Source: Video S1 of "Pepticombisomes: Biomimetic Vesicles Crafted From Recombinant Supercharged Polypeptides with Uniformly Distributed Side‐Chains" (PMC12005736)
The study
The authors build synthetic, cell-free vesicles as models of cell membranes. The building block ("pepticomb") is a recombinant elastin-like polypeptide, K18, made in E. coli, with 18 repeats of a pentapeptide that each carry one positively charged lysine. The negatively charged two-tailed surfactant didodecyl phosphate is bound to the lysines by ionic pairing. Dried films of this complex are rehydrated in water overnight to form vesicles, called pepticombisomes, which are studied by microscopy and simulation.

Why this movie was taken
It belongs to the part on the mechanical properties of the membrane, where vesicle contours are followed over time and compared with lipid and block-copolymer vesicles. It is a single-panel confocal time-lapse of pepticombisomes in one green channel. The dye is not stated for this movie; Nile Red marks the membrane in other experiments of the paper. No living cells are present. There are 81 frames, about 0.52 s apart, from 0 to 41.6 s on the printed clock. Scale bar 5 µm.

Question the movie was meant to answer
How does the outline of the vesicle membrane behave over time, and does its shape stay the same or change?

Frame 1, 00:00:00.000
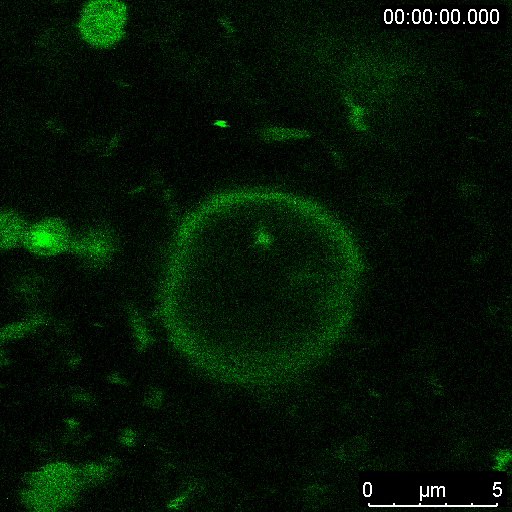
A pepticombisome is a closed membrane that assembles itself from K18 chains, whose lysines hold didodecyl phosphate by charge pairing. The surfactant's paired alkyl tails probably cluster away from water to form the membrane's hydrophobic part, while the peptide backbone ties neighbouring surfactants together near the water-facing surfaces. No metabolism or cytoskeleton drives this system, so any shape change must come from thermal energy, flow, contact with neighbours or osmotic imbalance. In lipid vesicles, a soft membrane with spare area undulates visibly, whereas a stiff or tense one holds its contour; the movie tests which behaviour this membrane shows.

At the start, the large vesicle, about 7.5 µm across, is closed: its labelled membrane forms a continuous ring around a dim lumen holding one small bright body, perhaps a trapped vesicle or aggregate. Its outline is rounded but not a perfect circle, with flatter stretches and a blunt shoulder, which hints at low tension and some excess area, though one frame cannot separate a fluctuation from a fixed shape. The ring's width is set largely by optical blur, so it does not give membrane thickness. Around it, rehydration has left smaller filled bodies, elongated pieces and a beaded chain, possibly small vesicles, tubules or unswollen complex.

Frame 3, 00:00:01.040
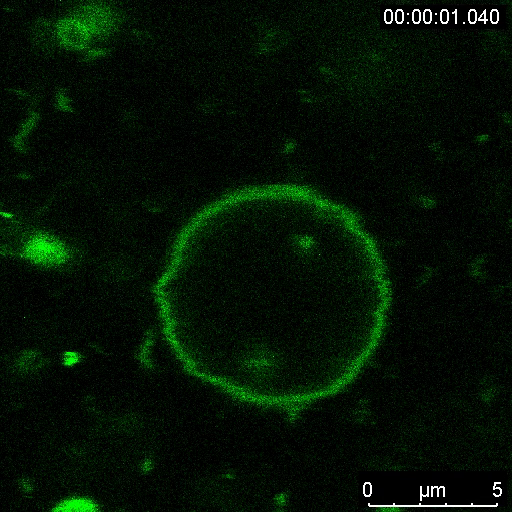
The membrane's outline is already changing within a second, which suggests it is soft and has spare area. It now has a pointed corner on one flank, a flattened to slightly concave stretch below it and a new shoulder on the opposite upper side, while the ring stays closed. Thermal bending is the likely cause, though flow or bumping neighbours could contribute, and the jagged edges at 0.52 s partly reflect movement during the scan.

The section also widens to about 9 µm as the ring sharpens, so the vesicle has probably shifted vertically and is now cut nearer its equator. True swelling would need roughly 40% more membrane area in a second, which is implausible. The earlier 7.5 µm was therefore probably an off-centre slice, and its broad ring an oblique cut through the wall.

The lumen holds at least two bodies: the second appears at 0.52 s and then dims, probably leaving focus. Their rapid displacement suggests a fluid interior.

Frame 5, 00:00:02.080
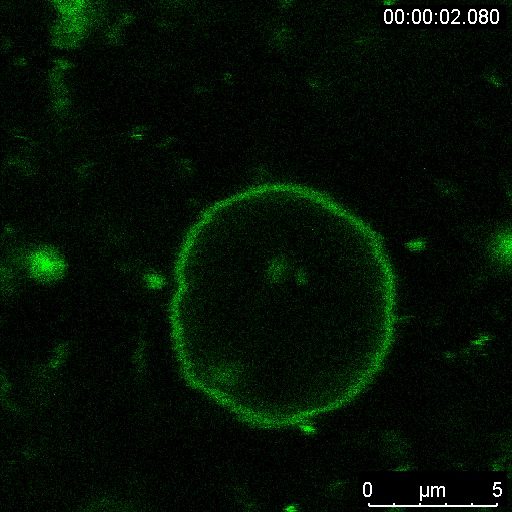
The membrane keeps bending and relaxing without a lasting crease, as expected of a soft sheet with spare area. The pointed corner is gone by 1.56 s, leaving a smoother, nearly round contour; by 2.08 s that flank has a shallow inward notch and the opposite side has flattened stretches. The vesicle also goes from slightly wider than tall to about 8.7 by 9.5 µm. Its section grows by roughly a tenth in area over the second, while the ring becomes thinner, so the imaging plane is probably still settling toward the equator; true swelling that fast remains implausible. The change of proportions comes on top of this. Thermal undulation fits it best, although drift during the line-by-line scan could exaggerate the elongation. A small particle lies outside the notch, but a visible gap gives no evidence that it pushed the wall.

A bright internal body touches or overlaps the wall at 1.56 s, then leaves only a blur nearby, so it probably moved out of focus rather than merging. A small outer appendage stays beside the lower wall throughout, suggesting that it is attached, unlike the freely moving debris.

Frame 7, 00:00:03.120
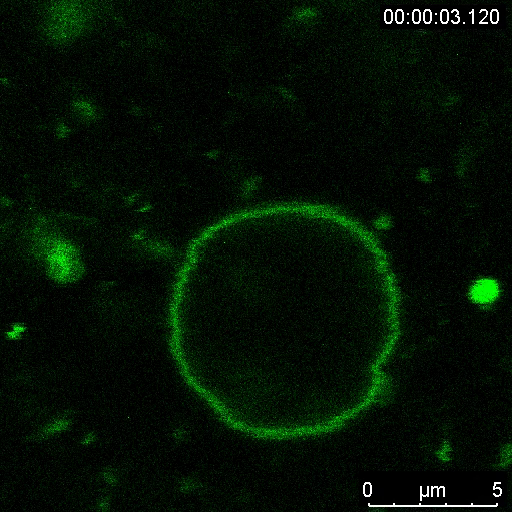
The membrane smooths out one deformation and forms another elsewhere within about a second, so its bends are not fixed in place. By 2.60 s the earlier notch has relaxed and the vesicle is nearly round, apart from a blunt corner on the opposite flank. By 3.12 s a sharper inward notch lies below that corner. The section stays near 9 µm across, so the closed membrane is still rearranging its contour rather than swelling.

The new notch may not be purely thermal: a faint body hugs the wall just outside it, perhaps a small vesicle pressing in or a fold of the same membrane partly out of focus. Another small body touches or overlaps the upper wall at 2.60 s and sits just beside it at 3.12 s, with no clear sign of fusion.

The lower-wall appendage fades and is no longer visible there, so my suggestion that it is attached is now weaker. The internal bodies also fade, probably by leaving the focal plane.

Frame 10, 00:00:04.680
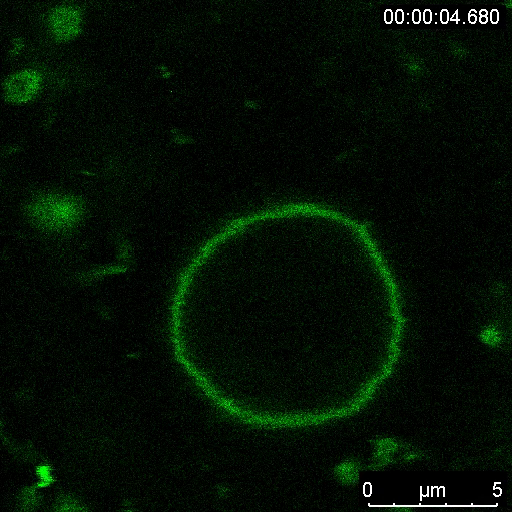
The membrane keeps exchanging one bend for another, and the fast loss of the sharp notch shows that even a tight deformation leaves no lasting crease. By 3.64 s that flank is smooth, with no body at the notch site; whether that was a pressing vesicle or a fold remains unresolved. The whole vesicle is now strongly stretched along an oblique axis, the largest broad deformation so far, and the same lower flank lies flat and well inside a circle of equal area. The membrane thus carries a broad bend where the tight one was, perhaps by chance. It is less stretched and taller than wide by 4.16 s, then slightly wider than tall at 4.68 s, with blunt corners between straighter stretches. Thermal undulations of a low-tension membrane still fit best.

The section ends at about 8.7 µm, a small drop that a shift in focus or tilt could explain, so it does not establish shrinkage. The body near the upper wall persists at 3.64 s but is gone at 4.16 s, when a small kink appears nearby; a slight kink is still there at 4.68 s. Contact is possible, but no fusion is visible.

A neighbouring body about 1.5 µm across now shows a dim centre and brighter rim, suggesting that at least some smaller bodies are hollow vesicles.

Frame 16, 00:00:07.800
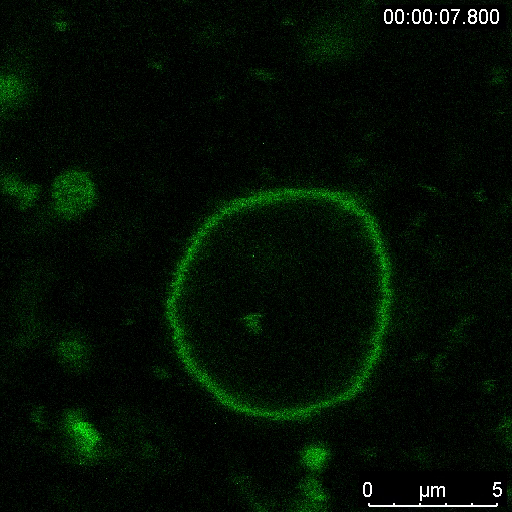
The membrane is still fluctuating around roughly the same size. At 5.20 s one flank has straight stretches meeting at a corner, and by 5.72 s it is smooth while a shallow notch crosses the lower wall on the other side, gone by 6.24 s. A blunt point then forms on the first flank at 6.76 s, while the opposite flank bends slightly inward, and a point is still recognisable at the same place at 7.80 s, though softer. The rest of the outline has been replaced meanwhile, so this is probably not one whole shape relaxing slowly. In simple membrane theory, tight bends such as a point relax faster than broad ones, so repeated bending at one place, or chance, may explain the point better than slow decay.

Small bodies lie near the notch at 5.72 s and beside the wall at 6.76 s, so contact may add to thermal motion; none visibly fuses. The section stays near 8.7 µm, giving no sign that the earlier small drop was continuing shrinkage. A body is again visible inside the lumen, supporting the idea that the trapped bodies had left focus rather than escaped.

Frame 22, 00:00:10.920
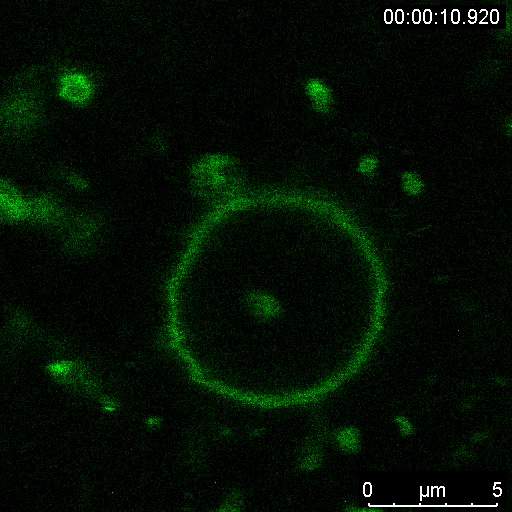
The membrane keeps fluctuating but spends more of this interval near a circle. The blunt flank point is gone by 8.32 s, when the opposite flank is shallowly dented; that dent smooths by 8.84 s. A blunt point returns on the first flank at 9.88 s, so repeated bending there, not only slow relaxation, may explain its apparent persistence. Thermal undulation remains the best explanation.

A bright body meets the upper wall at 9.88 s, and a more diffuse, rounded body adjoins the same place through 10.92 s. If it is one object, it is probably a small vesicle or aggregate lingering in contact, perhaps adhering. The wall beneath stays continuous, with no visible fusion.

The section falls to about 8 µm in the last half second as the ring broadens and dims, suggesting an off-equator cut rather than shrinkage; some apparent rounding could share that cause. An internal body stays in view from 9.36 s, and a neighbouring body resolves as a ring, strengthening the evidence for small hollow vesicles.

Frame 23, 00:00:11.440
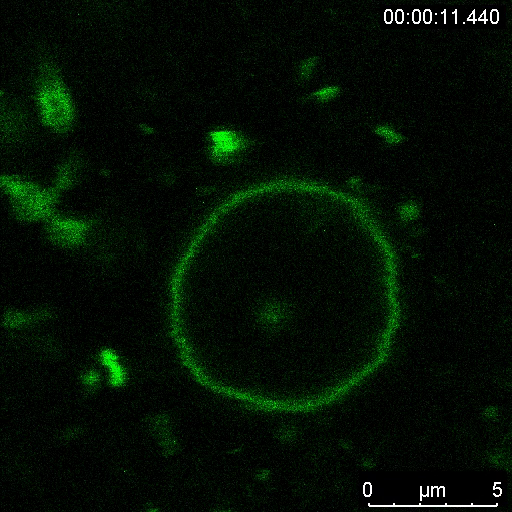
The membrane is still rearranging its bends, and its section returns to about 8.6 µm as the ring becomes thinner and sharper. This supports reading the brief drop to about 8 µm as an off-equator cut rather than lost volume. Some of the previous frame's roundness may have come from that cut, because the sharper section again has straighter stretches meeting at blunt corners on the upper and lower parts of one flank. These are shallow bends, consistent with modest thermal undulation of a membrane with a little spare area.

The body that adjoined the upper wall is no longer there. A compact, brighter body now lies about 1.5 µm outside it, and if this is the same object, its contact was brief, so my suggestion of adhesion is weaker. The wall it left is smooth and continuous, with no visible tether, scar or sign of fusion. The internal body remains in the lumen but blurs, probably drifting out of focus.

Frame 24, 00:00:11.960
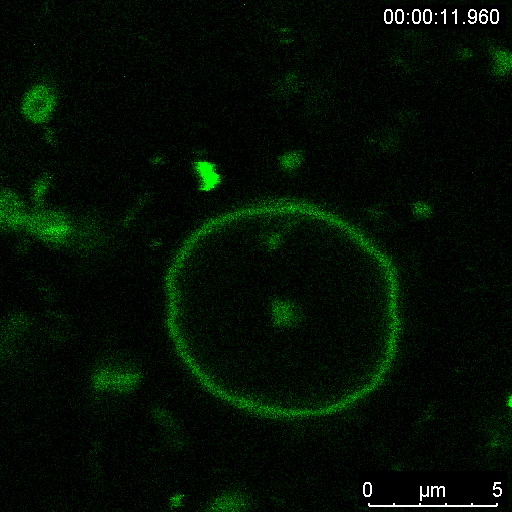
The membrane has changed from a nearly round outline to a flattened one in half a second. Its section keeps its width of about 8.7 µm but shortens to roughly 8 µm, mainly because the upper wall moves inward by almost 1 µm while the lower wall shifts only slightly. Unequal movement of opposite walls argues against simple translation and fits a broad, low-order undulation, which a closed vesicle could accommodate by bulging out of the imaged plane. Drift during the line-by-line scan could also compress the section. The upper wall looks more diffuse, so it may be tilted or moving there, while a straight upper flank now ends in a blunt shoulder.

The bright outer body shifts in the same direction as the upper wall, staying more than 1 µm away; shared flow is possible, but direct pushing is not supported. Inside, the central body sharpens and a second appears beneath the upper wall, probably entering focus, since no membrane opening is visible.

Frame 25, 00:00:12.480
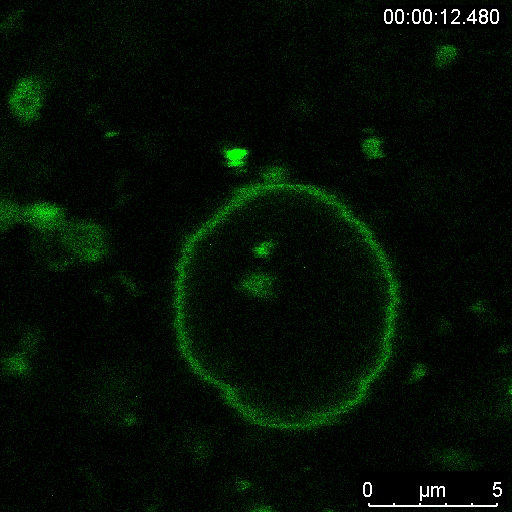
The membrane reverses its flattened shape within half a second: the section lengthens from about 8.0 to 9.3 µm and narrows from about 8.7 to 8.3 µm. Upper and lower walls move outward in opposite directions, so the vesicle is deforming rather than just drifting. Its long axis now lies far from that of the flattened outline, which supports the broad thermal undulation proposed earlier. The section's area grows by only about 7%, more plausibly a change in out-of-plane shape or imaging level than swelling.

Shallow inward notches appear on both lower flanks at nearly the same height. They may be true bends, but motion along the scan axis could produce such a matched pair. A diffuse body adjoins the upper wall without visible fusion.

In the lumen, the upper body shifts about 0.5 µm and the lower one about 1.5 µm, so they are not rigidly linked. Such independent motion fits Brownian movement, perhaps with some internal flow, in a watery interior.

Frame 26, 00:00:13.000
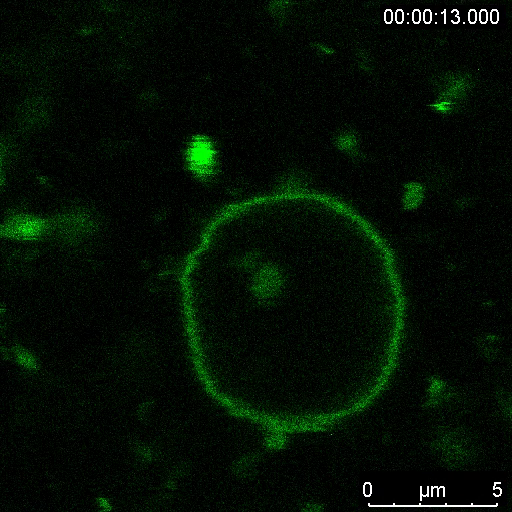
The membrane partly gives back its elongation and moves its tightest bend to a new place, as expected if many undulations rise and decay independently. The section keeps its width near 8.3 µm but shortens by about 0.3 µm, mostly through the upper wall moving inward. Both lower notches are gone, leaving no crease, though their simultaneous loss does not settle whether they were real bends or scan distortion. A small inward kink now sits above a blunt corner on one upper flank. The opposite wall shows no matching notch, so a local bend is likely. A faint wisp lies just outside the corner, without clear evidence that it pulls on it.

The diffuse body still adjoins the upper wall as that wall moves, suggesting lingering contact, and a small body now touches the lower wall; neither visibly fuses. The bright outer body shifts about 1.4 µm sideways, opposite to the vesicle's slight displacement, which weakens the earlier suggestion of shared flow. Inside, the upper body fades while the lower stays central and diffuse, probably reflecting separate changes in depth.

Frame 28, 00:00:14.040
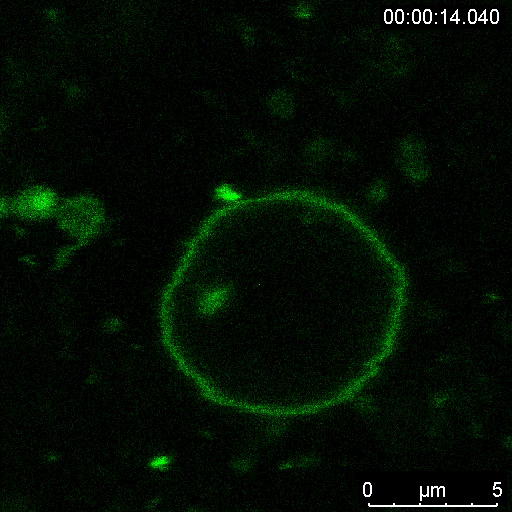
The membrane swings its long axis round within a second. The section widens from about 8.3 to 9.1 µm and shortens from about 9.0 to 8.4 µm, mostly in the second half of the interval, while its area barely changes. That supports a broad undulation redistributing existing membrane. At 13.52 s a dent on one flank faces an outward corner on the other, which sideways drift during the scan could partly explain. By 14.04 s the dent is gone, and a blunt corner sits higher on the opposite flank.

The internal body moves about 2 µm toward the flank that bulges outward, so water moving inside the lumen may add to its Brownian motion.

The bright outer body, if the same one, now touches the upper shoulder, where the wall remains continuous. The diffuse body has left the upper wall, and the lower one separates without a visible tether, so lasting adhesion looks less likely.

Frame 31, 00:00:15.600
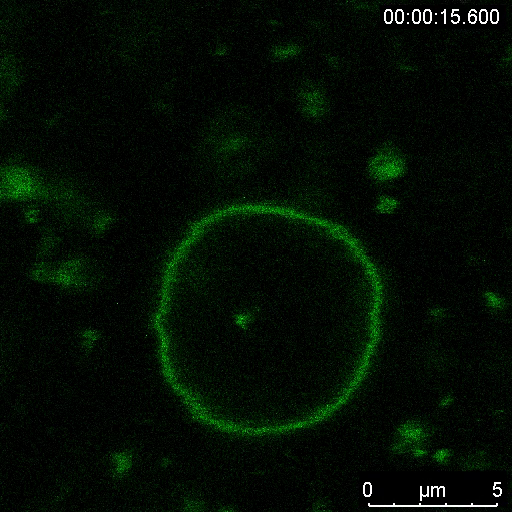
The membrane passes from an oblique stretch to a nearly round outline and then to a squarer one, so it still settles on no fixed shape. At 14.56 s the section is longest toward the lower flank opposite the internal body, with a long straight stretch along the upper flank. By 15.08 s it measures about 8.7 µm both ways, and by 15.60 s about 8.4 by 8.6 µm. This small decrease is within earlier changes attributed to focus or tilt. At 15.60 s a small outward point on one flank faces a slight dent at the same height on the other, so sideways motion during scanning may contribute.

A small outer body meets the upper flank at 15.08 s, just above a shallow inward kink. By 15.60 s it is nearly 2 µm away and the wall is smooth. Contact may have caused the kink, but no tether or fusion is visible. The bright outer body also leaves the wall, weakening the case for lasting adhesion.

The internal body appears as a rounded disc, fades, and then a compact spot appears nearer the centre, possibly another trapped body.

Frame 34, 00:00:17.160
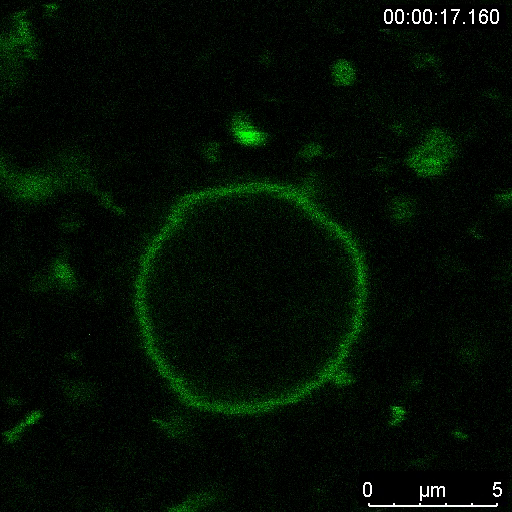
The membrane bulges sideways and then recovers, so even a broad deformation lasts only about a second. The section grows from about 8.6 µm both ways to nearly 9 µm at 16.12 s, with a shallow kink on one upper flank, then becomes about 9.2 by 8.5 µm at 16.64 s. By 17.16 s it is back near 8.6 µm both ways, but not circular: straighter stretches meet at blunt corners on the upper and lower parts of one flank. This again fits low-tension thermal undulation, with the transient area gain probably coming from out-of-plane shape or focus.

The whole vesicle also shifts by roughly 1 µm, mostly after 16.12 s, showing that it is free in the water; drift during the scan may exaggerate some bends.

A small body now touches the lower wall on the opposite flank, beside a slight inward bend. Contact may contribute, but the wall stays continuous and fusion is not visible. The compact internal body fades by 16.64 s, when only faint bodies remain lower in the lumen, probably from depth changes.

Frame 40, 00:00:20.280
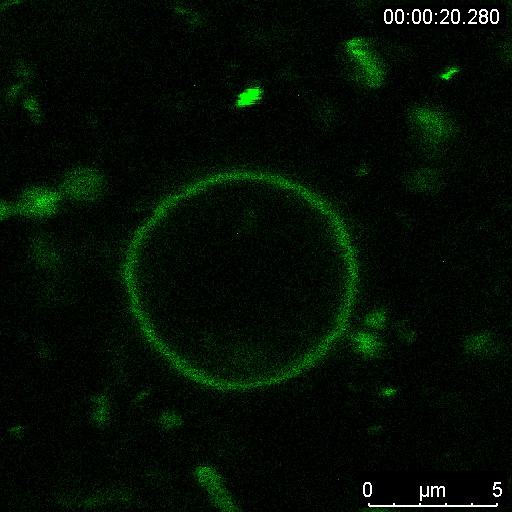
The membrane passes through several angular outlines and ends unusually smooth, so its corners are temporary bends rather than fixed facets. By 18.20 s one flank is straight below an upper corner, and at 18.72 s a sloping stretch on the opposite lower flank makes the section lopsided. At 19.24 s that opposite flank comes to a blunt point, which is gone by 19.76 s. By 20.28 s the outline is a gentle oval, about 8.7 by 8.2 µm. Low-tension thermal undulation still fits; the small loss of section area could come from out-of-plane shape or focus.

Small bodies repeatedly meet the wall. One lies beside a dent on the lower flank at 18.20 s, and a cluster touches nearby at 19.76 s but has separated by 20.28 s, without visible fusion. Contact may shape local bends, but corners also form where no neighbour is seen.

A bright internal body appears at 18.20 s and nears the lower wall by 18.72 s, consistent with Brownian motion in a fluid lumen. Outside, a rim-bright sphere stays beside the beaded chain from 18.20 s, suggesting that some beads are linked vesicles.

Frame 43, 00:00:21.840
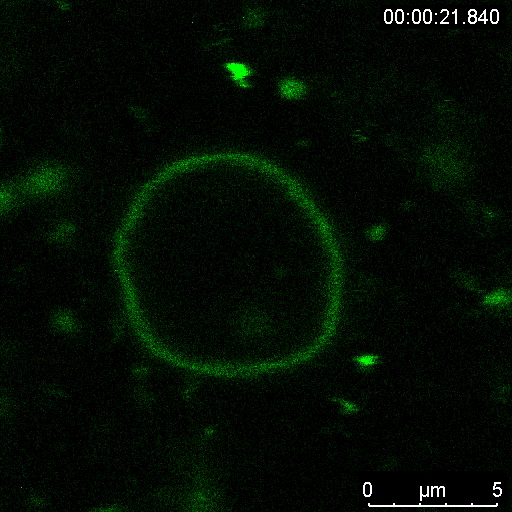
The membrane swings from nearly circular to sharply angular and back to broad bends within about a second, so short-wavelength bending again dies away without leaving a crease. At 20.80 s the section is about 8.9 µm both ways, with only a slight flattening on one lower flank. By 21.32 s it is about 8.6 by 8.3 µm, with several blunt corners and an inward notch on that flank. By 21.84 s the notch is gone, leaving a long straight upper stretch, a lower corner and a blunt point on the opposite flank. Low-tension thermal undulation fits, though the notch forms near where a faint outer body had touched half a second earlier, so contact may have helped. The late shift of the vesicle by about 0.6 µm may also distort the outline during scanning.

An internal body sharpens into a disc about 1.2 µm across, then shifts and blurs, as expected of a particle diffusing through the focal plane in a fluid lumen. The rounded end of the beaded chain and the elongated outer piece also fade, probably by changing depth.

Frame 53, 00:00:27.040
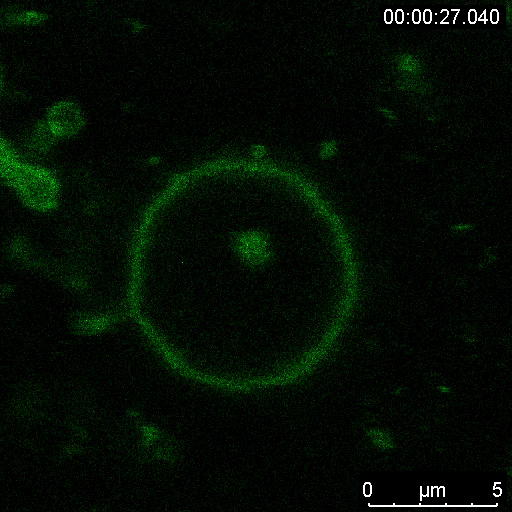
The membrane now keeps its overall shape close to round, while its small bends carry on. Over five seconds the broad stretching falls to about half its earlier strength, but tight dents and corners are no weaker: straighter stretches meet at corners at 23.92 s, and one upper flank is dented at 25.48 and 26.00 s. The section shrinks nearly evenly from about 8.4 to 8.1 µm by 23.40 s, stays there to 24.44 s and is back near 8.4 µm by 24.96 s. The ring is broad and dim, so an off-equator cut is likelier than lost volume. A brief rise in tension could damp broad bends before tight ones, but the imaging plane or chance could also make the vesicle look calmer.

Outer bodies still meet the wall. One touches a straightened lower flank at 24.44 s, and at 27.04 s a faint bridge joins an elongated body to a blunt corner on that same side. It could be a thin tether, but blur or overlap could also explain it, and no fusion is visible.

An internal body enters focus by 25.48 s and crosses about 2.4 µm of lumen by 27.04 s, consistent with Brownian motion, perhaps aided by internal flow.

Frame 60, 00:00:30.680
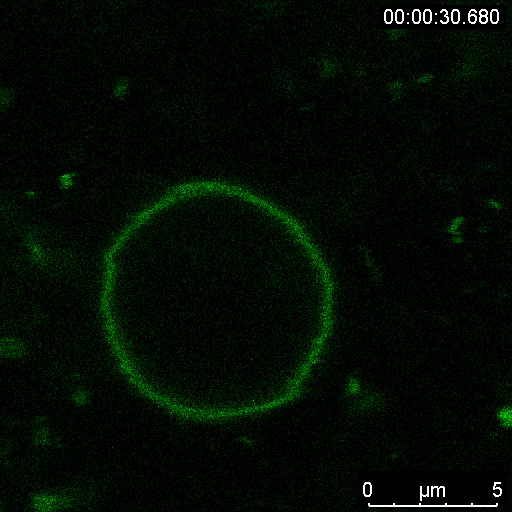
The membrane returns to broad deformation, so whatever calmed it did not last. At 27.56 s the outline has straighter stretches and blunt flank points. It is wider than tall at 28.08 s, then at 28.60 s stretches to about 9.0 by 8.3 µm, the strongest elongation of this interval, and loses that shape by 29.12 s. The ring is still broad at 28.60 s, so an off-equator view alone does not hide broad bends; a passing rise in tension or chance remains possible for the quiet stretch. A shallow dent appears on one lower flank at 29.64 s, followed by a small notch on the opposite flank at 30.16 s. By 30.68 s both are gone, leaving a sharp kink on the upper part of the first flank and a corner diagonally opposite. A faint outer body lies beside the 30.16 s notch, so contact may contribute there, but no neighbour touches the final kink, which fits thermal bending.

The ring sharpens from 30.16 s as the section reaches about 8.7 µm, probably an imaging plane nearer the equator, and the vesicle has drifted about 1.4 µm overall.

The possible tether is not supported: by 27.56 s a clear gap separates the elongated body from the wall, and the corner there has softened. The internal body fades, probably by changing depth.

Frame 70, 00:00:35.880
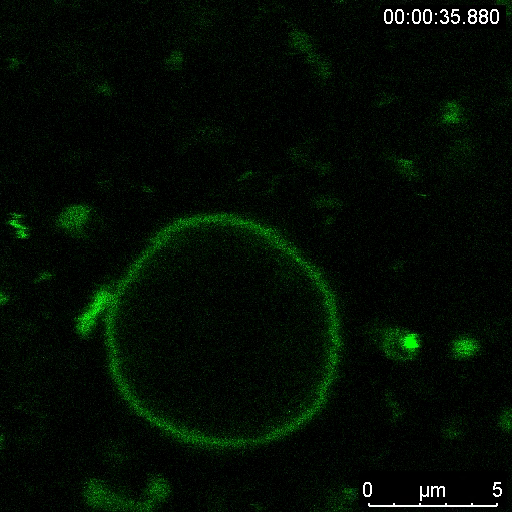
The membrane keeps trading bends while its average size holds: the section begins and ends near 8.7 µm, so five more seconds bring no net swelling or shrinkage. The kink at 30.68 s relaxes, and by 32.24 s one flank is pointed below a straight upper stretch. At 32.76 s the whole vesicle is flattened and tilted, about 9.0 by 8.2 µm, the broadest deformation here. Half a second later it is instead taller than wide, about 8.5 by 8.9 µm, with an inward notch on that flank; by 34.84 s it is again slightly wider than tall. By 35.88 s that flank is smooth and the opposite upper flank is straight. Low-tension thermal undulation still fits.

A diffuse body nears the opposite flank and abuts it at 34.84 s; a bright elongated body touches almost the same place at 35.88 s. If they are one object turning or changing depth, contact lasted about a second, suggesting weak adhesion or chance lingering. The wall stays continuous, without visible fusion, but contact may help straighten the flank above.

From 31.72 to 35.36 s one or two internal bodies stay within about 1.6 µm of the same flank while brightening and fading. Free diffusion should have spread them further, so slowed motion near the wall or weak sticking is possible.

